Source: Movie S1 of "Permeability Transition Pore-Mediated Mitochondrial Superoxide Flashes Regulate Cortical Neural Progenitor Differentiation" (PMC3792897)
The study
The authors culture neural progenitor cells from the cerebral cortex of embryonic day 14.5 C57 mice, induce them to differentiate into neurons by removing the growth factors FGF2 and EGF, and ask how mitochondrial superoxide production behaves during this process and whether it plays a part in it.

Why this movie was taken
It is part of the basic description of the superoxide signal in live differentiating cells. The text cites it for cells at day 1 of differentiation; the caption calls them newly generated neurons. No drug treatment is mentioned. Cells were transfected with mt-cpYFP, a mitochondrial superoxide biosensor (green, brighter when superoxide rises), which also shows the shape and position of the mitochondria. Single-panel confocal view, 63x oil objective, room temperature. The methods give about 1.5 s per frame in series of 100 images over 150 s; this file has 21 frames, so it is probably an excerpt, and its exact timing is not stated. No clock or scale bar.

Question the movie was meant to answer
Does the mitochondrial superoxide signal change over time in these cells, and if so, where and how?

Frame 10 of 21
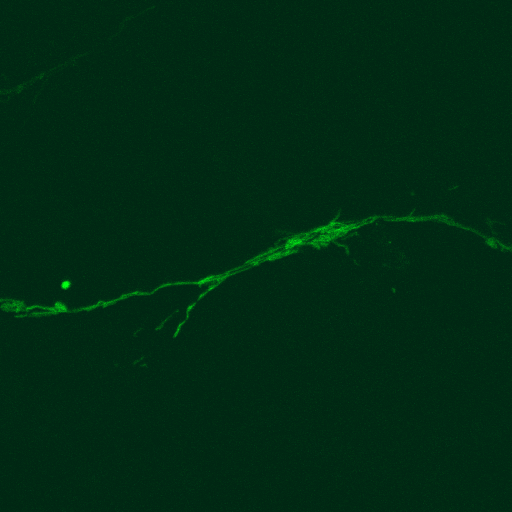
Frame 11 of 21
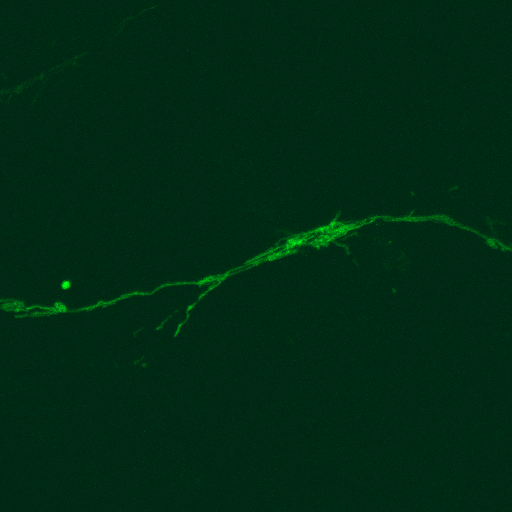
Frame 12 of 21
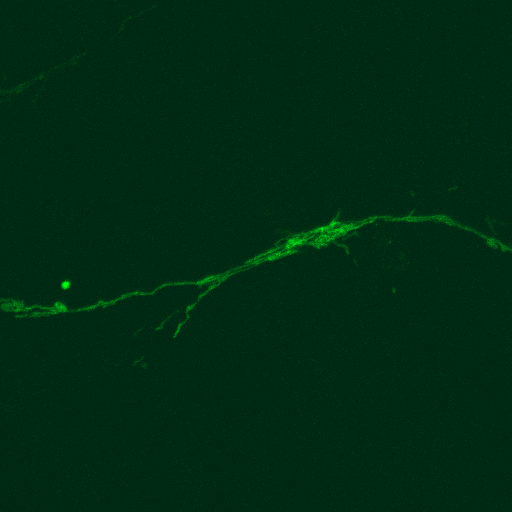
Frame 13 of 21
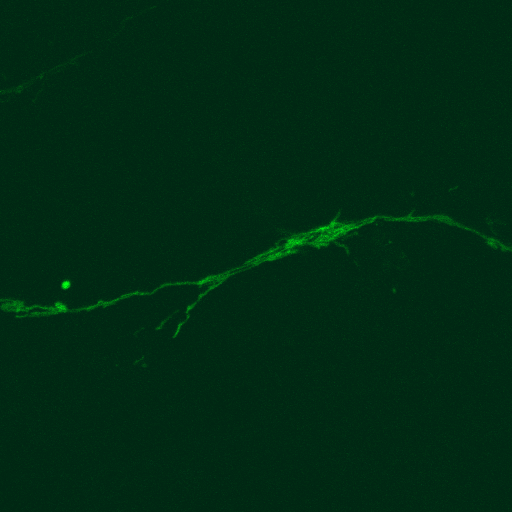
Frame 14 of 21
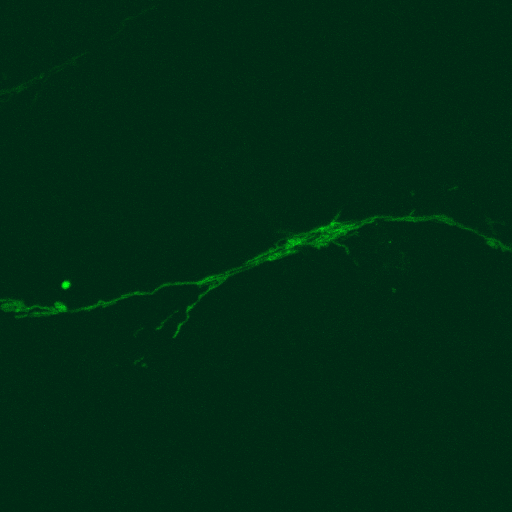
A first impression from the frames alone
A flash of most of the mitochondrial network appears to travel along the cell with a delay of about one frame. Seen: the signal is flat through frame 9. At frame 10 the forked process and its branch jump about 40-70%, the cell body about 30% and the unforked process about 20-35%. At frame 11 the forked process already slips, while the cell body reaches about 45% and the unforked process about 40-55%. The forked process also falls first (frame 12) and the rest follows (frame 13). Known: electrically continuous mitochondria can equalise within milliseconds, much faster than this lag. Inference: the event may be relayed between mitochondria or follow a cytosolic signal such as calcium, rather than being one electrical unit discharging. Only one frame resolves the lag, and line scanning may create part of it, so the order is moderately supported and the mechanism is open.

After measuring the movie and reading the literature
A whole-cell mitochondrial flash is not quite simultaneous
In the one whole-cell flash available, in one young nerve cell, the mitochondria on the forked side brighten abruptly while those of the cell body and the other process rise more slowly, peak about one frame (roughly 1.5 seconds) later and fade later, although the paper calls such flashes simultaneous.

This is one whole-cell flash in one cell (1 of 1). No record of membrane potential or calcium and no fast scan exists, so the cause cannot be tested here.

The paper says such flashes occur simultaneously throughout the cell. The pixels qualify this. The forked process, its branch and the long left filament jump to 64% above baseline in frame 10 and then fall. The cell body and unforked process reach 34%, peak at 52% in frame 11 and still stand at 47% in frame 12, when the forked side is at 33%. Baseline varies by about 1%. The first reader's observation holds.

How the timing changes along the cell is less clear than I first thought. There is no gradient along the forked side. Through the neck and cell body the change is graded over about 120 pixels; a sharp step fits worse than a ramp or even a straight line. I therefore withdraw the claim of two sharply bounded domains.

Line scanning gives a lead of the same sign, but only 0.1-0.2 frame; 0.45-0.7 remains after correction. On matched scan lines the decay differs across the neck and the right end lags the cell body. Against this, the matched-row rise ratio at the neck does not differ. Drift, saturation and repeated frames do not explain the result.

Later onset is not established. A common onset with a slower rise in the late region fits better than a delay, and frames about 1.5 s apart cannot settle it. Two explanations are almost equal: relay through weakly coupled mitochondria (about 0.4), and a common trigger with slower local response (about 0.35). The case for relay rests partly on published networks that flash with no resolvable delay or within 10 ms. A sweeping cytosolic signal is less likely because separate mitochondria near the cell body stay dark, although they may belong to another cell.

At frame 10 a small loop at the fork vanishes or merges and the branch tip retracts, so some shape change accompanies the flash.

Movie S2 shows only a local neurite flash whose three segments peak together, apart from a thin strip that peaks one frame earlier as a gap opens. It cannot test repetition. Figures 1, 2 and 5 and Figure S1 contain no regional timing. Spread of flashes between mitochondria is known, very fast or over about 100 s; what remains new is a single case with a lag near one second. A fast line scan through the neck with a potential dye would decide.

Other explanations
1. Common trigger, different local kinetics (slower sensor or matrix response in soma and unforked process). For: best fit, BIC 432 vs 508; graded change. Against: needs a regional cause anyway; the forked side is uniform over a long filament and a branch. About 0.35, nearly equal to the preferred reading.
2. Line-scan order alone. For: right sign if top-down; the graded part spans rows and it adds 0.1-0.2 frame. Two of the matched-row comparisons show no difference. Against: 0.45-0.7 frame remains after correction; the decay differs in matched rows and the right end differs from the soma. About 0.05.
3. Cytosolic signal, such as calcium, sweeping the cell. For: graded transition through the cell body. Against: nearby mitochondria stay dark, though they may belong to another cell; no timing gradient on the left; no mitochondrial calcium rise with flashes in HeLa (PMC3981180) and a fall in muscle (PMC2946926). About 0.1.
4. Asynchronous firing of small mitochondria averaging to a slow rise. For: block scatter above the noise model, chi2/dof 1.9-2.1. Against: 1.7 on the early side too; 0 of 45 late blocks show the early pattern. About 0.07.
5. Focus or movement. For: a fork loop vanishes or merges and the branch tip retracts at frame 10; the bead dims about 10%. Against: other objects do not brighten; drift under 0.5 px. About 0.03.

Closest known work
Nearest: PMC5020656 (opened, passages): whole-cell cpYFP flashes in hyperfused HeLa; line scans to 763 microseconds/line resolve no local delay. Same: probe, cell-wide extent. Left as new: a lag of about one frame between regions of one whole-cell flash in a differentiating neural cell, seen once.
PMC3981180 (opened, passages): pH flashes spread between contiguous mitochondria without matrix exchange; global flashes rise within 10 ms. Same: spread. Differs: much faster, HeLa, pH probe.
PMC4802380 (opened, passages): redox and pH events in axons cluster and follow in neighbours after about 100 s; wave-like signalling is cited. Same: sequential events in neurons. Differs: separate organelles, much slower.
PMC2946926 (opened, passages): muscle flashes in discrete coherent units that do not simply propagate. Same: bounded participation. Differs: no later region.
PMC5484698 (opened, passages): dendritic flashes; no lag in the passages returned.
PMC2813265, PMC3150422 (not opened, abstract openings only): ROS-induced ROS release, a possible mechanism under stress.

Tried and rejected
Sharp step between two domains: my first reading, not upheld; a ramp and even a straight line have lower BIC. Scan order alone: rejected as the whole cause. One travelling wave over the entire cell: not supported on the forked side, not excluded for the middle and right. Pure translation of one flash shape: poor fit, chi2 786 for 208 points. Per-pixel centroid map: too noisy. Filament-level border map: only suggestive. Movie S2 peak-time map: dominated by bleaching and drift outside the true flash. Fig 2A scale bar not used for speed because it implies an implausibly small field (inference).

